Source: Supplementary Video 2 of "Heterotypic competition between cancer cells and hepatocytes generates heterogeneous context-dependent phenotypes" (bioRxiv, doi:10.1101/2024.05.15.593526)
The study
The authors grow AML12 cells, a mouse hepatocyte line, with cancer cell lines from various tissues, in 2D and in 3D, and follow both populations over days. They also make experimental liver metastases in mice.

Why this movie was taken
It shows live 2D cocultures with mouse cell lines, filmed by confocal microscopy. According to the text, 2D time-lapses ran from day 3 to day 5 of culture and were used for particle image velocimetry. AML12 cells express EGFP (green); the partner cells express TdTomato (red). Both are cell labels, not activity reporters. Three panels: green at left, red in the middle, merge at right, with the cell line named in each single-colour panel. The file plays several cultures one after another: the first is the control, AML12 with AML12; the last is AML12 with Pan02 (pancreatic adenocarcinoma). Which lines come between should be read from the labels. One image every 30 min; no clock or scale bar is visible in the frames seen.

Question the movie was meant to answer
How do the green AML12 cells move, and does their arrangement or the space they occupy change, with each red partner?

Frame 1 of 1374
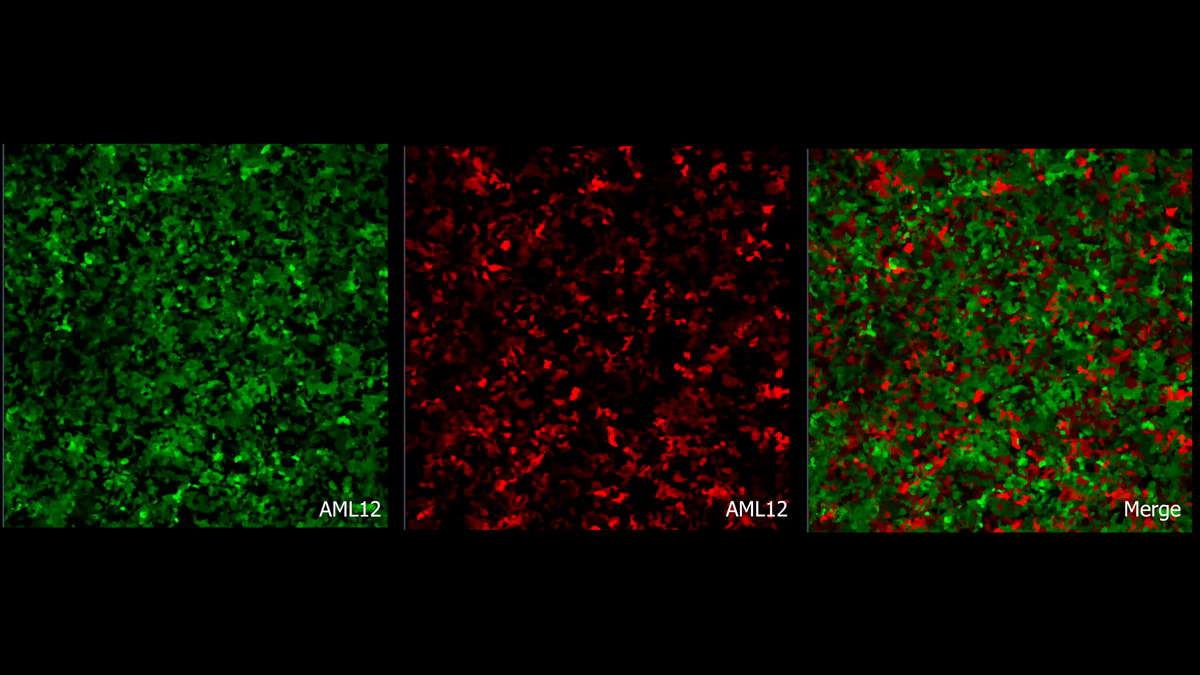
Two populations of the same hepatocyte line share one sheet here: AML12 cells carrying EGFP and AML12 cells carrying TdTomato. AML12 cells come from a mouse expressing a TGF-alpha transgene. They are epithelial, and in other work they attach to their neighbours through cadherin junctions and pull on the substrate with actomyosin, so in a crowded layer each cell's movement is constrained by the cells around it. Because the partners should differ only in their label, this control shows how hepatocytes move and mix among their own kind. Later cultures replace the TdTomato partner with cancer cells, testing whether differences in adhesion, contractility, motility or growth make the hepatocytes cluster, flow or give up space.

At the start, probably about day 3 of culture, the layer is nearly confluent and well mixed. EGFP cells form a branching, connected network, and TdTomato cells fill many of its gaps singly or in small irregular groups, with no large segregated domains or smooth border between them. EGFP cells cover more of the area. TdTomato cells range from compact to elongated or branched, and their uneven brightness probably reflects expression level or thickness, not activity. Remaining dark spots could be bare substrate or dimly labelled cells. One frame cannot show movement.

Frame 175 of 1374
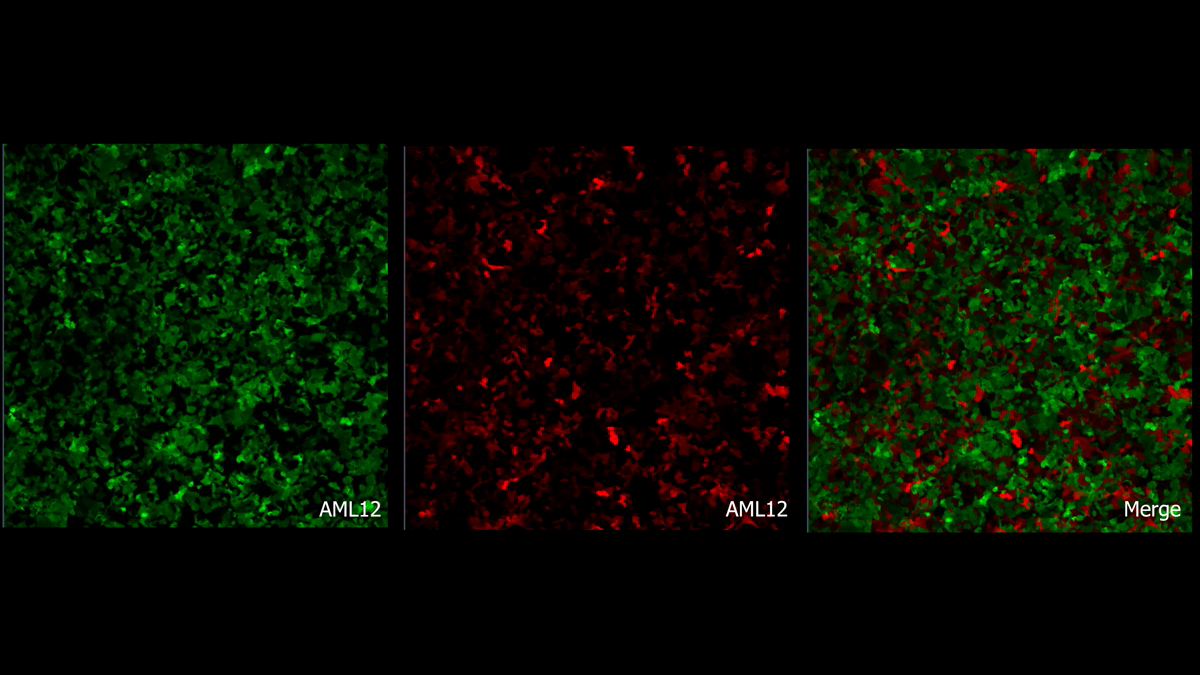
The hepatocyte sheet behaves like a crowded, nearly jammed epithelium: cells adjust their shapes and shift locally but rarely change neighbours. Many bright TdTomato cells, including a large elongated one in the lower centre, can be followed throughout and keep nearly the same surroundings, and a dark gap beside another bright cell persists with only slight reshaping. In the upper left, TdTomato signal drawn out into a crescent suggests a cell squeezing or stretching between neighbours. Matched adhesion and contractility probably explain why neither population sorts out or pushes the other aside.

TdTomato dims gradually across the field, and EGFP dims more mildly, yet the faint cells remain in place and no matching holes open. This therefore looks more like photobleaching or reduced expression than TdTomato cells being lost. The 30-min interval would make 175 frames longer than the stated day 3–5 window, so each image is probably held for two frames. That makes this interval about 43 h, in which the typical hepatocyte shifts by only a small part of its own width.

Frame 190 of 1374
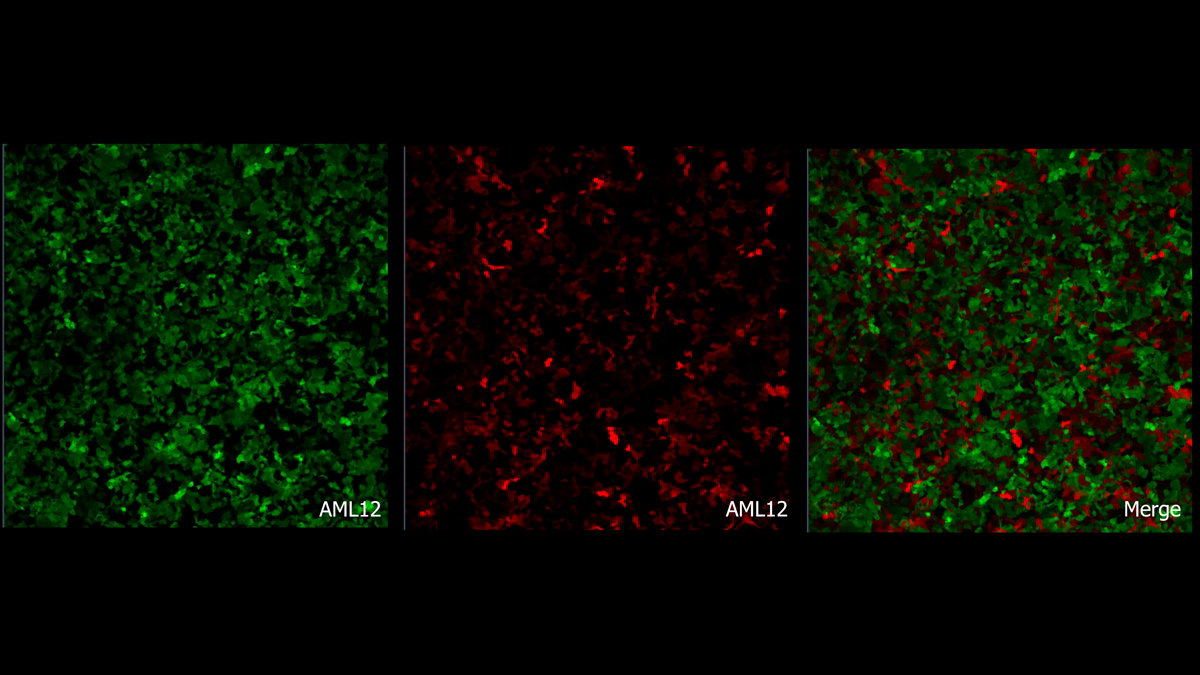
The hepatocyte sheet keeps its arrangement over this short interval: EGFP and TdTomato AML12 cells stay interspersed, and neither population visibly gathers into domains or takes space from the other. The thin, drawn-out TdTomato cell still lies against the same EGFP neighbours. The dark gap beside a bright TdTomato cell neither closes nor widens, so the surrounding cells are not visibly spreading into it, although it could hold a dimly labelled cell.

This fits cells held in place by crowding and by matched adhesion and contractility, as suggested earlier. With two frames per image, the interval is probably about 4 h. Hepatocytes shift roughly half as far here as over an equal number of frames near the start, so the layer seems to be settling further, although the dimmer labels make such small motions hard to measure and force balance cannot be seen. The small brightness differences are no more than flicker and give no sign of cell loss or division.

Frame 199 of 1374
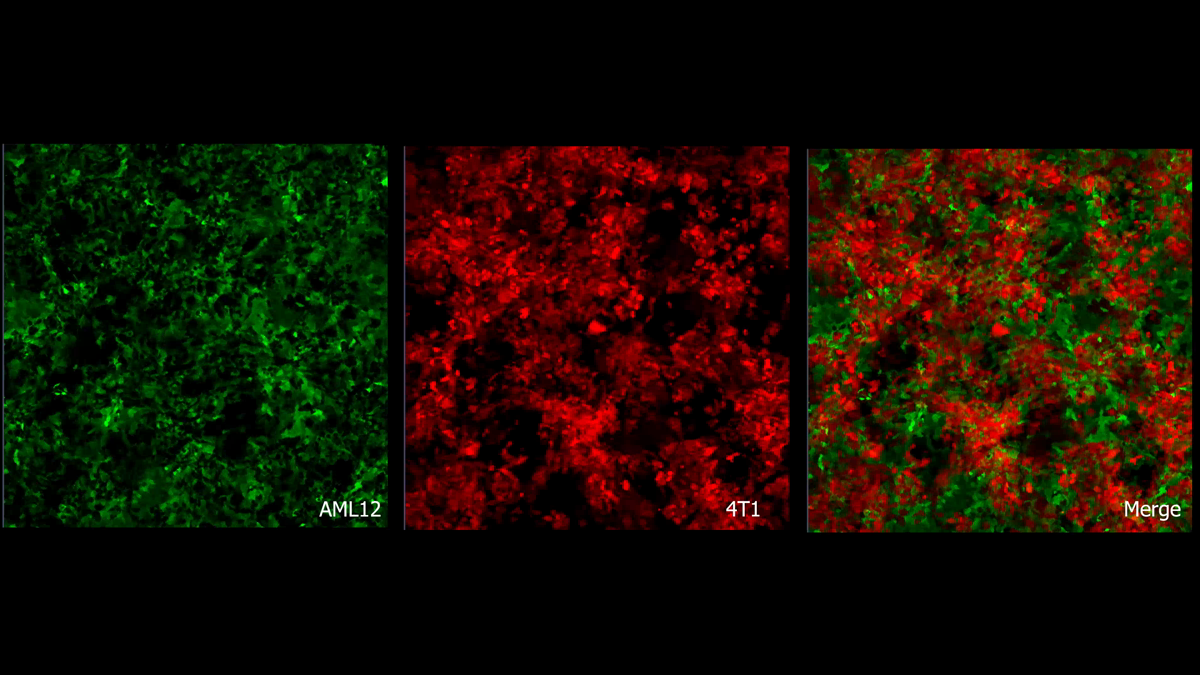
The hepatocytes now share their layer with 4T1 cells, a mouse mammary carcinoma line, so the jump from sparse to abundant TdTomato is a change of culture, not growth or invasion. Near the start of this sequence, 4T1 cells already form broad, densely packed patches that join across much of the layer, whereas control TdTomato cells lay singly or in small groups. EGFP AML12 cells fill many of the spaces between patches and also run through them as thin, broken strands, so the populations are only partly segregated, with ragged borders.

Fast division, for which 4T1 is known, would leave daughters side by side and could build such patches by day 3; stronger 4T1–4T1 adhesion could add to this. The narrow EGFP strands may be hepatocytes squeezed between or lying under or over tumour cells. Seeding ratio or brighter TdTomato could also explain the larger 4T1 area, and one frame cannot show whether AML12 cells are losing ground. Areas dark in both labels may be bare substrate or dim cells.

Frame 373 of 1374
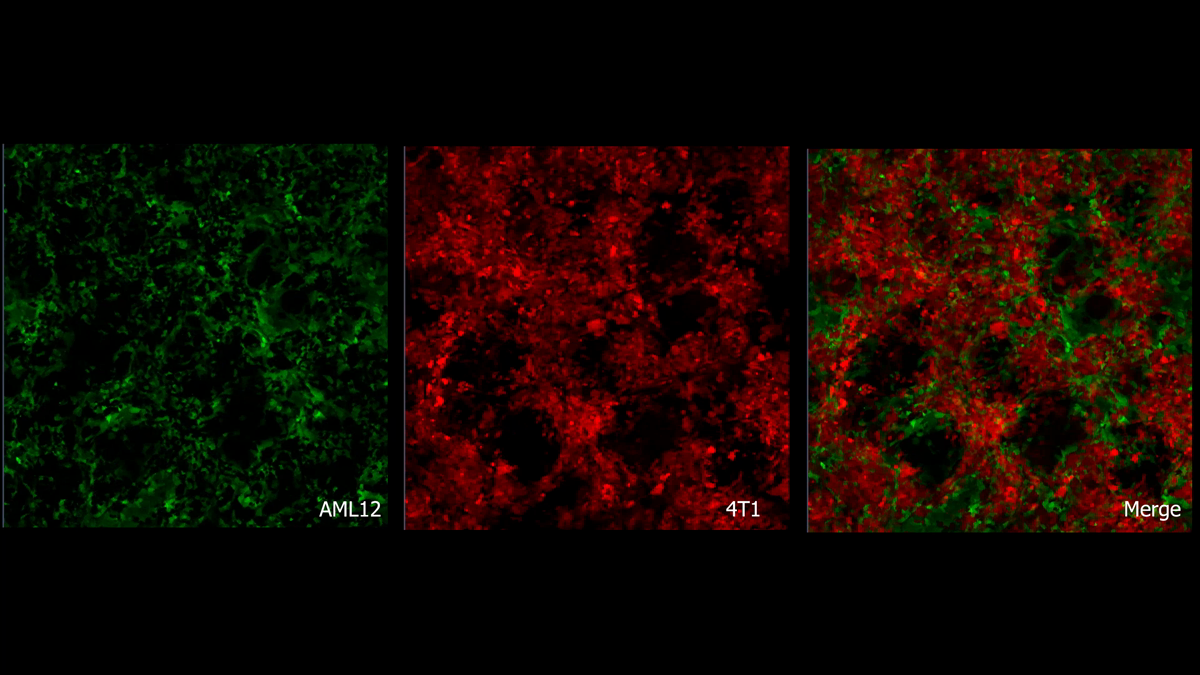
The mixed layer is reorganising into a mesh, but 4T1 cells gain no net ground: their label covers about four-fifths of the field throughout, while openings between the patches become larger and rounder. The clearest opening, beside the bright 4T1 hub, starts ragged with tumour cells inside it. Its empty area roughly doubles and it gains a smooth, curved edge mostly in the first two-thirds of the interval, then changes little. The hub and a large bright 4T1 cell nearby stay roughly in place, so this is local retraction and compaction rather than a field-wide flow.

Rounding suggests tension along the rim, probably actomyosin pulling cells together faster than they spread. EGFP hepatocytes lose broad, spread areas, falling from about 70% to 50% of the field after allowing for bleaching, and persist as thin strands and small pieces, some curving around openings. Over four-fifths of the area they lose already carried 4T1 label; most of the rest becomes dark in both labels, perhaps bare substrate or cells lifted out of the confocal plane. Hepatocytes therefore seem to thin or vanish mainly among, under or over 4T1 cells already there, rather than before an advancing 4T1 front. They may be squeezed, overgrown or dying, though bleaching could still exaggerate the loss.

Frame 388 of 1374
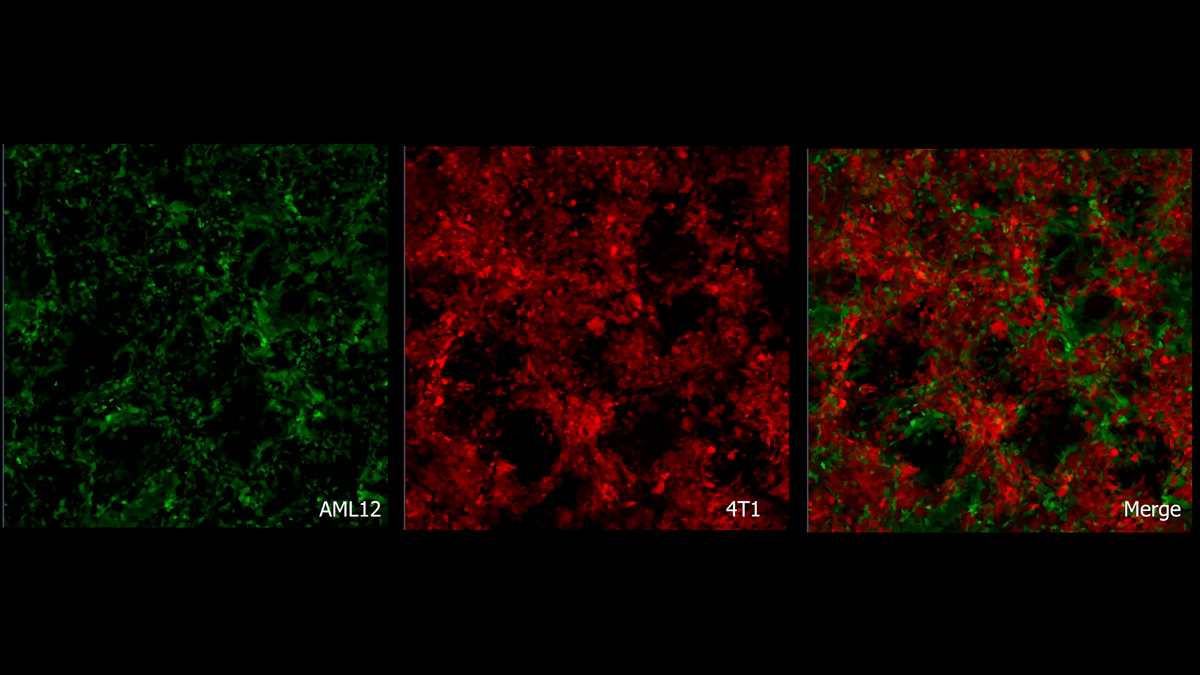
The 4T1–AML12 mesh holds its shape over this short interval: the 4T1 hub, its bridges and the rounded openings beside it stay in place, and the large bright 4T1 cell keeps its position next to an opening. EGFP hepatocytes still curve along opening edges and persist as thin strands and small pieces between tumour patches. Cells within the patches change shape or shift only slightly, and neither population visibly gains ground.

Openings that neither close nor keep widening suggest that pulling by the surrounding cells is roughly balanced by their grip on the substrate and on each other. With two frames per image this is about 4 h of culture, and cells shift only about a third as far as in an equal interval near the start, so the layer really has slowed. Crowding, weaker motility or exhausted medium could slow it as well as balanced force. No further broad EGFP loss is apparent, so the hepatocytes are not being cleared abruptly here, although slow squeezing, overgrowth or death remains possible.

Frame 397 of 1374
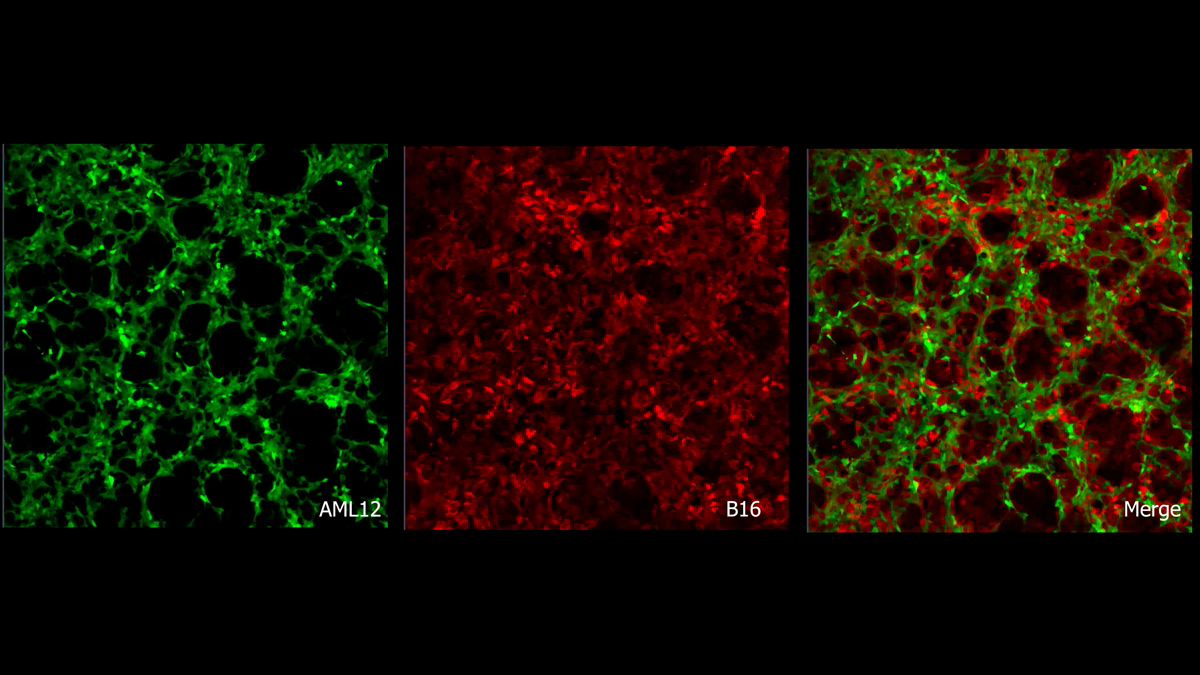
The hepatocytes now share their layer with B16 cells, a mouse melanoma line, so the new pattern reflects a change of culture rather than recovery from the 4T1 arrangement. Near the start of this sequence, AML12 cells already form a continuous mesh of cords, with stretched cells curving around many rounded, smooth-edged spaces. Most of these spaces contain dim B16 cells, and brighter B16 cells lie among the cords. A few openings are dark in both labels and may be bare substrate or very dim cells.

Here the hepatocytes stay connected, unlike the broken EGFP strands among 4T1 patches. Stronger AML12–AML12 adhesion and actomyosin tension along the cords could round the pockets, with more loosely attached B16 cells collecting inside. B16 cells dividing within the pockets and pressing outward could give the same shape. Whether the pockets grow or the cords tighten should help separate these; one frame cannot. Seeding ratio and uneven TdTomato also limit comparison of the areas each line occupies.

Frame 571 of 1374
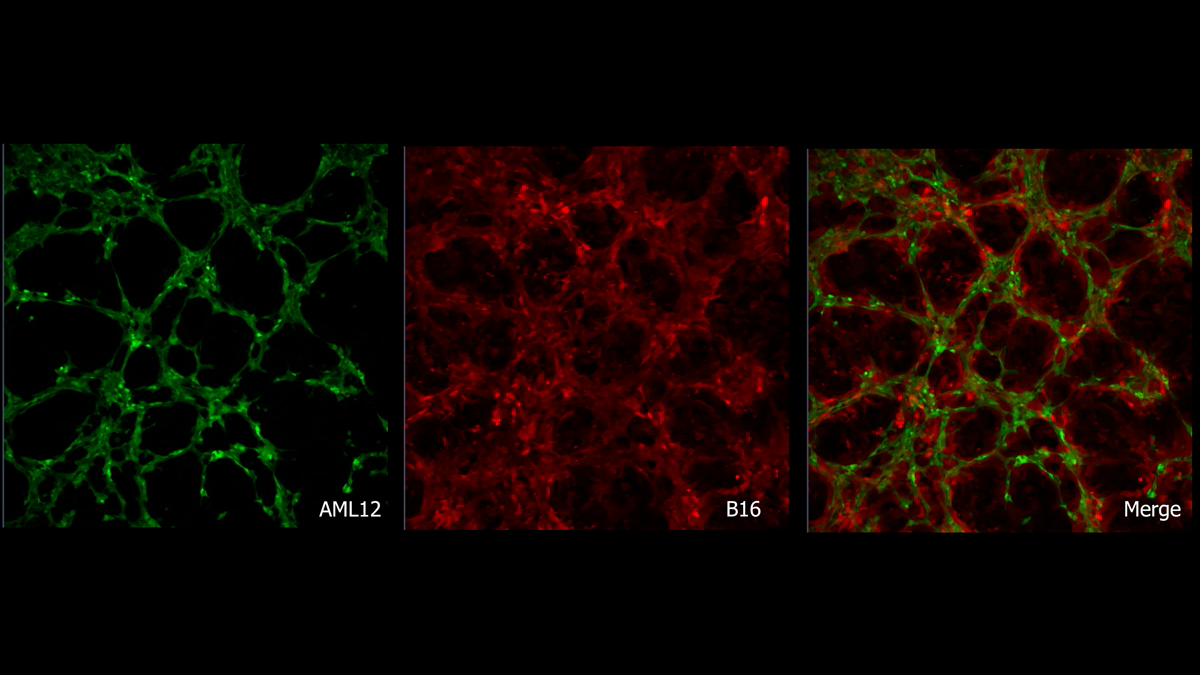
The hepatocyte mesh coarsens under probable tension: AML12 cells draw together into fewer, thinner cords joined at thick, concave-sided nodes, and small pockets merge into larger ones. Most of this happens early, when ragged EGFP clusters compact and pocket rims smooth; later the main nodes stay roughly in place while cords slowly thin. Some links narrow or part, leaving tapered spurs with free ends, as expected when pulling exceeds adhesion between stretched cells. The hepatocytes shift toward their own denser regions and travel about ten times as far as in the control.

B16 cells also reorganise. Scattered bright cells become fewer, elongated B16 cells increasingly lie along the AML12 cords, and TdTomato inside the pockets falls by about a third while it barely drops along the cords. The melanoma cells are therefore not simply sorted into pockets, as my earlier note suggested; many are now aligned with the hepatocyte framework, and those left behind are fewer, thinner or out of plane. Pockets that enlarge while losing label argue against B16 growth pushing outward, so cord tightening seems likelier, as the straight cords and concave nodes also suggest. EGFP area falls from about 54% to 36% of the field, but compaction and death cannot be separated here.

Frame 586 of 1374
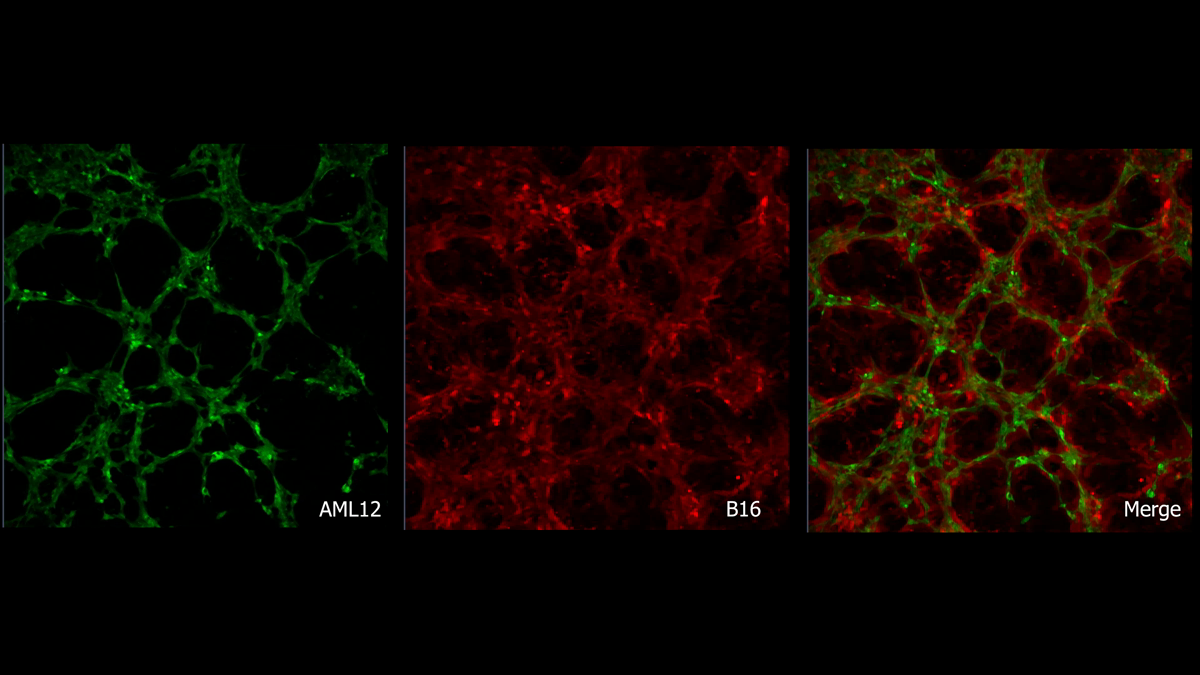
The AML12 mesh holds its shape over this short interval: its thick nodes, the thin cords between them and the small closed ring of hepatocytes near the centre all persist, and no link visibly parts or forms. A tapered AML12 spur reaching into a pocket also stays extended. A stretched cell cut free at one end would be expected to recoil, so its tip is probably still anchored to the substrate or to B16 cells.

Elongated B16 cells remain along the cords, and dim TdTomato signal persists inside many pockets, so these are not simply empty holes. B16 cells there may be thin, weakly labelled or out of the focal plane. With two frames per image this is about 4 h, and the hepatocytes shift only about a quarter as far as in an equal interval near the start. That slowing is consistent with pull along the cords being roughly balanced by grip at the nodes, although slow thinning could continue.

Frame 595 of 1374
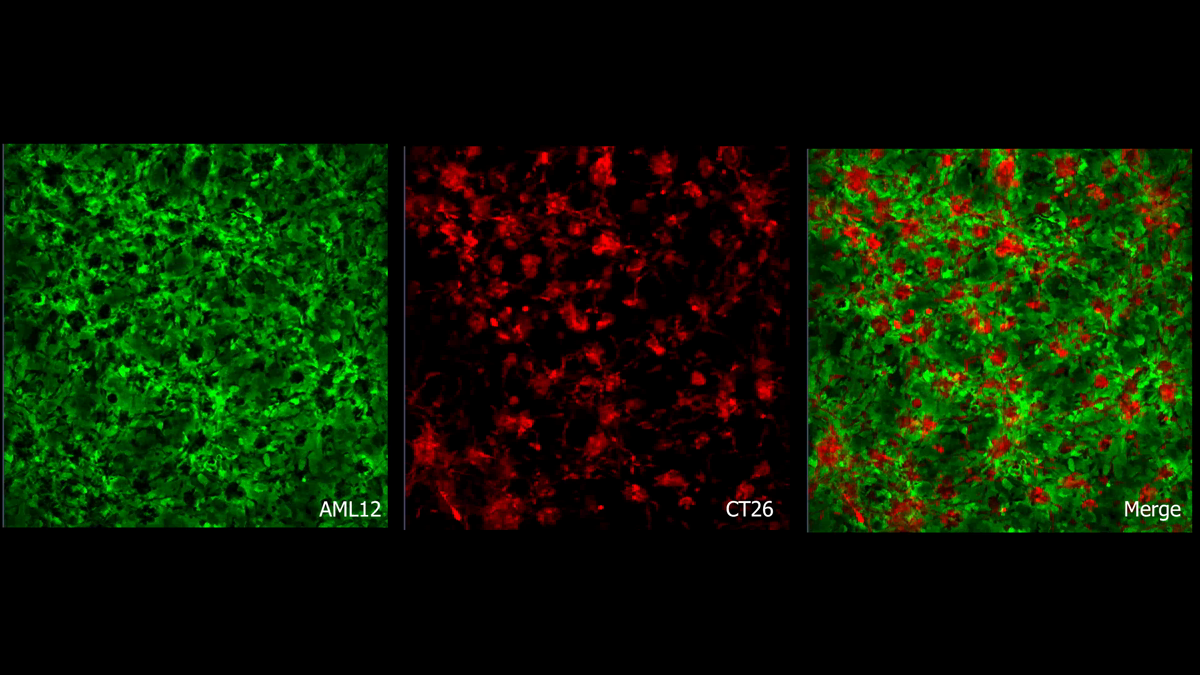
The hepatocytes now share their layer with CT26 cells, a mouse colon carcinoma line, so the lost mesh reflects a new culture, not cords re-spreading. Near the start of this sequence, AML12 cells form a nearly continuous sheet punctured by many small, rounded gaps, and most gaps hold a compact CT26 cluster. Thin CT26 strands also run between hepatocytes and link some clusters. The tumour cells thus form scattered islands, unlike the joined 4T1 patches.

Each island probably grew from one or a few seeded cells whose daughters stayed together, hemmed in by the surrounding sheet; CT26 cells gathering by adhesion could look the same. Bright, narrow AML12 cells beside many islands may be compressed or thickened there, while dimmer, broader ones appear spread flat. Whether the islands enlarge and merge, or the hepatocytes pull back into cords as with B16, should show whether this sheet holds; one frame cannot.

